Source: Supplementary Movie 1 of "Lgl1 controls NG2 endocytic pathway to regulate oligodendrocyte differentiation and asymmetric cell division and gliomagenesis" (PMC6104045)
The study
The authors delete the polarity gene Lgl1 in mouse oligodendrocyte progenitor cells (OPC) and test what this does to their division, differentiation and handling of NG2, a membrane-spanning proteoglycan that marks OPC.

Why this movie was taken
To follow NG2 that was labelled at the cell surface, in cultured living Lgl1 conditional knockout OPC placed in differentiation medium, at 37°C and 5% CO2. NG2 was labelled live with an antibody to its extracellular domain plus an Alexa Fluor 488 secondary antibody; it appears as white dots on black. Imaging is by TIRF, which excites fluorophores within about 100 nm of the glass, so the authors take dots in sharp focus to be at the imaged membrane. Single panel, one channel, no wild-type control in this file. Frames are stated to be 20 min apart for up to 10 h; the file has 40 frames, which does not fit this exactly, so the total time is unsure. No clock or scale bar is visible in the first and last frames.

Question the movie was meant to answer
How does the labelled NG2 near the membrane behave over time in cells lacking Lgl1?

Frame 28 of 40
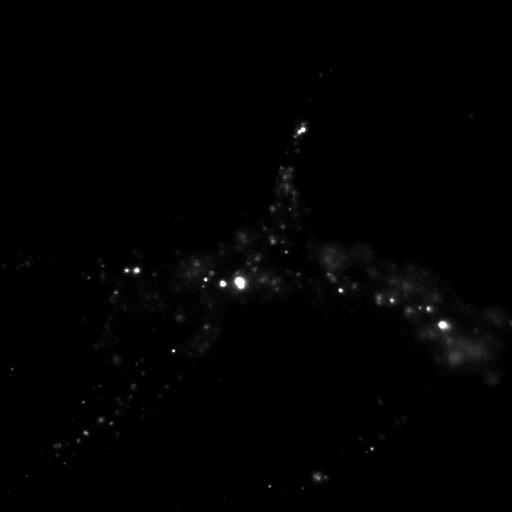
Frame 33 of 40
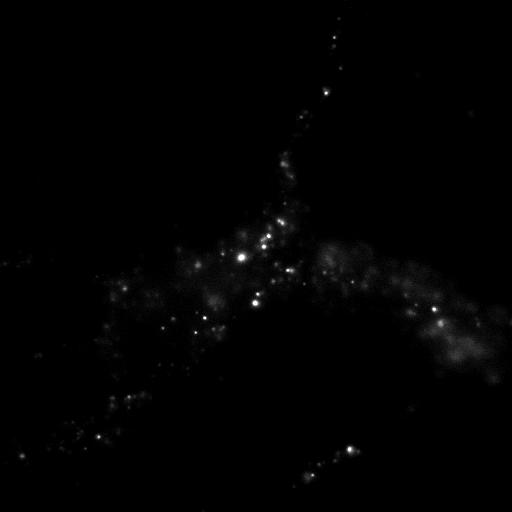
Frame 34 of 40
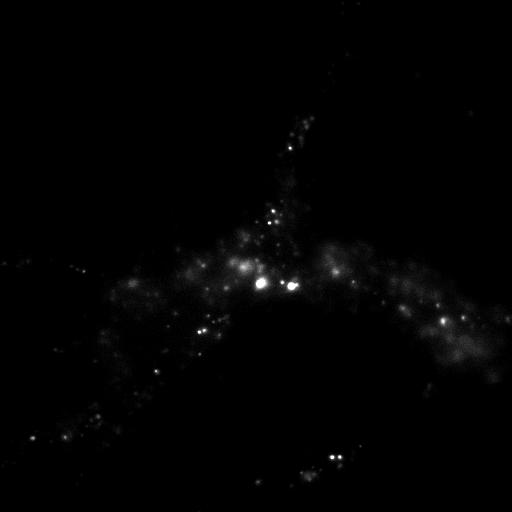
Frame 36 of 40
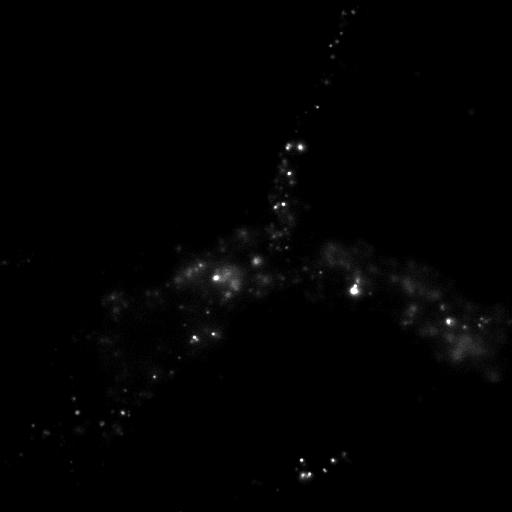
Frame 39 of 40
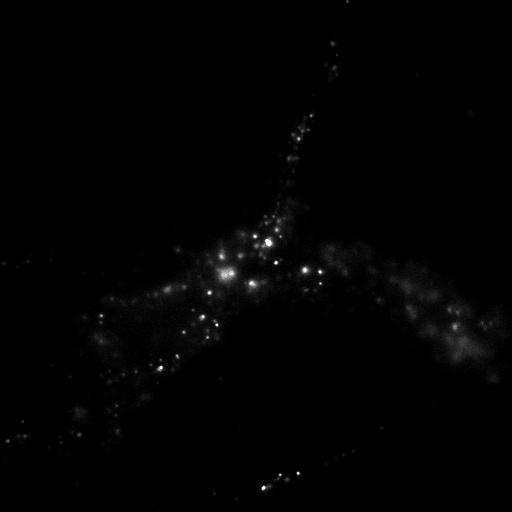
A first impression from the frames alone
Trailing NG2 cargo catches the slowed leading group just before the row speeds up. Seen: the leading group advances by ever smaller steps from the early movie to about frame 36. Over frames 28-33 (frame 30 is not in the sheets) a separate haloed punctum behind it keeps moving outward and brightens. It probably becomes the tight pair that sits close behind the leaders at frames 34-35, and by frame 36 the puncta are intermixed. From frame 37 to 40 the group advances several times faster. Inference: membrane, receptor or adhesion cargo delivered to a stalled front could restart process extension. A motor-driven burst, or a change in an unseen neighbouring cell, could give the same order by coincidence. This is a single event, and the notes record the parts without linking them.

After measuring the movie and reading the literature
Dots move back along a neighbour's existing process
In one process in one movie, a row of NG2 dots that looked like a stalled cell front restarted by arriving cargo lies along a process that the paper's own image shows already covering that ground, and the dots move away from its free end for an untested reason.

What cannot be tested comes first: there is one row, one burst, one movie, no membrane signal over time and no wild type. Cause is therefore open.

The first reader saw a row of NG2 dots slow, be approached by a brightening dot, and speed up, and inferred that cargo restarted a stalled front. The motion is real. After correction with a static spot, the haloed blob moves 5.5 px per frame early, 1.5 in frames 26-36 and 13.7 in frames 37-40. Drift and repeated frames do not explain it. The trailing object moves and brightens up to frame 33, and a pair is about 30 px behind the blob in frame 34.

The interpretation fails on the Tom image of the same cell. Figure 6f shows two thin processes under the arch; one has a rounded free end where the row begins, and both run out at the bottom edge. The row follows the longer one for most of the movie. Its cell outline matches early rather than late dot positions, so the ground was probably covered before the dots crossed it. The dots move away from the free end. They are not advancing a front. Two cautions: at frame 40 the blob is about 16 px off that process line, and assignment to the cell in the corner is inferred.

The proposed link is also weak inside the movie. A dimmer dot is ahead of the blob in 21 of 21 frames from 20 to 40. It may speed up one frame sooner, but that rests on the final burst. A 13.5 px step in frame 25 came with the trailing group more than 50 px behind. Dots beside the blob in frames 15, 17, 21, 27 and 30-33 brought no burst. Nearby brightness does not predict the next step before the last episode (rho 0.15), although over all frames it does (rho 0.42, p 0.009), which is the one measurement in the first reader's favour.

I first favoured withdrawal of the process. Two measurements speak against it: the second group and the blob do not step together significantly (r 0.38, p 0.11), and tip-side dots stay behind while the blob moves 44 px in frames 37-40. Withdrawal and transport within a standing process are now equally likely.

Saltatory OPC motion and oligodendrocyte process retraction are known. The paper shows the process and the first dots of the row without comment. Interest is low; the useful point is that this row lies outside the cell that the authors outlined.

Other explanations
1. Shortening process carrying the dots: 0.4; see evidence against above.
2. Proximal transport inside a standing process: 0.4; fits changing spacing, overtaking and dots left behind; very slow net speed fits less well, and 20-min frames cannot show runs.
3. Cargo arrival restarting a stalled, advancing front (first reader): about 0.03. The path was already covered, motion is away from the free end, the blob is not foremost, earlier neighbours gave no burst. For it: in the 1 burst, arrival does come first, and the all-frames correlation (rho 0.42) has the predicted sign.
4. Arrival as a true trigger of a faster proximal phase: about 0.05; one event, chance order is simpler.
5. Dragged debris, retraction fibre or detached process: about 0.1; cannot be separated without membrane imaging.
6. Drift, focus or repeated frames: rejected for the motion. The brightening may be an axial change in TIRF.

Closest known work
PMC3648797 (opened in part), nearest: cultured OPC move in a saltatory way, mean 5.6 um/h. Same: stop-and-go motion, similar speed if frames are 20 min apart. Differs: cell bodies, no NG2, no Lgl1 loss. PMC3676349 (opened in part): oligodendrocyte processes retract and regrow in time-lapse; mature cells, injury or NMDA. PMC3817099 (opened in part): TC10 vesicles move outward and inward, exocytosis supports neurite outgrowth; neurons, seconds scale. PMC6104045 (source, opened in part): same cell, row not discussed. Left as new: only the description of one stop-and-go NG2 row moving away from a process tip in an Lgl1 knockout culture. Not opened: PMC3267745, PMC5741660.

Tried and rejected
Process retraction as the settled explanation: dropped after step correlation (r 0.38, p 0.11) and the dots left behind in frames 37-40. Whole-cell registration as drift reference: too affected by blinking dots; a static spot was used, after a first misplaced crop returned zero. Automatic tracks of the dot ahead (from frame 28) and trailing dot (frames 30-31) jumped, so both came from hand-picked spots. Outermost-dot readouts were contaminated by the main cell's arm or by faint isolated dots and are not used as proof of tip withdrawal. Arrival versus speed: none before the final episode.

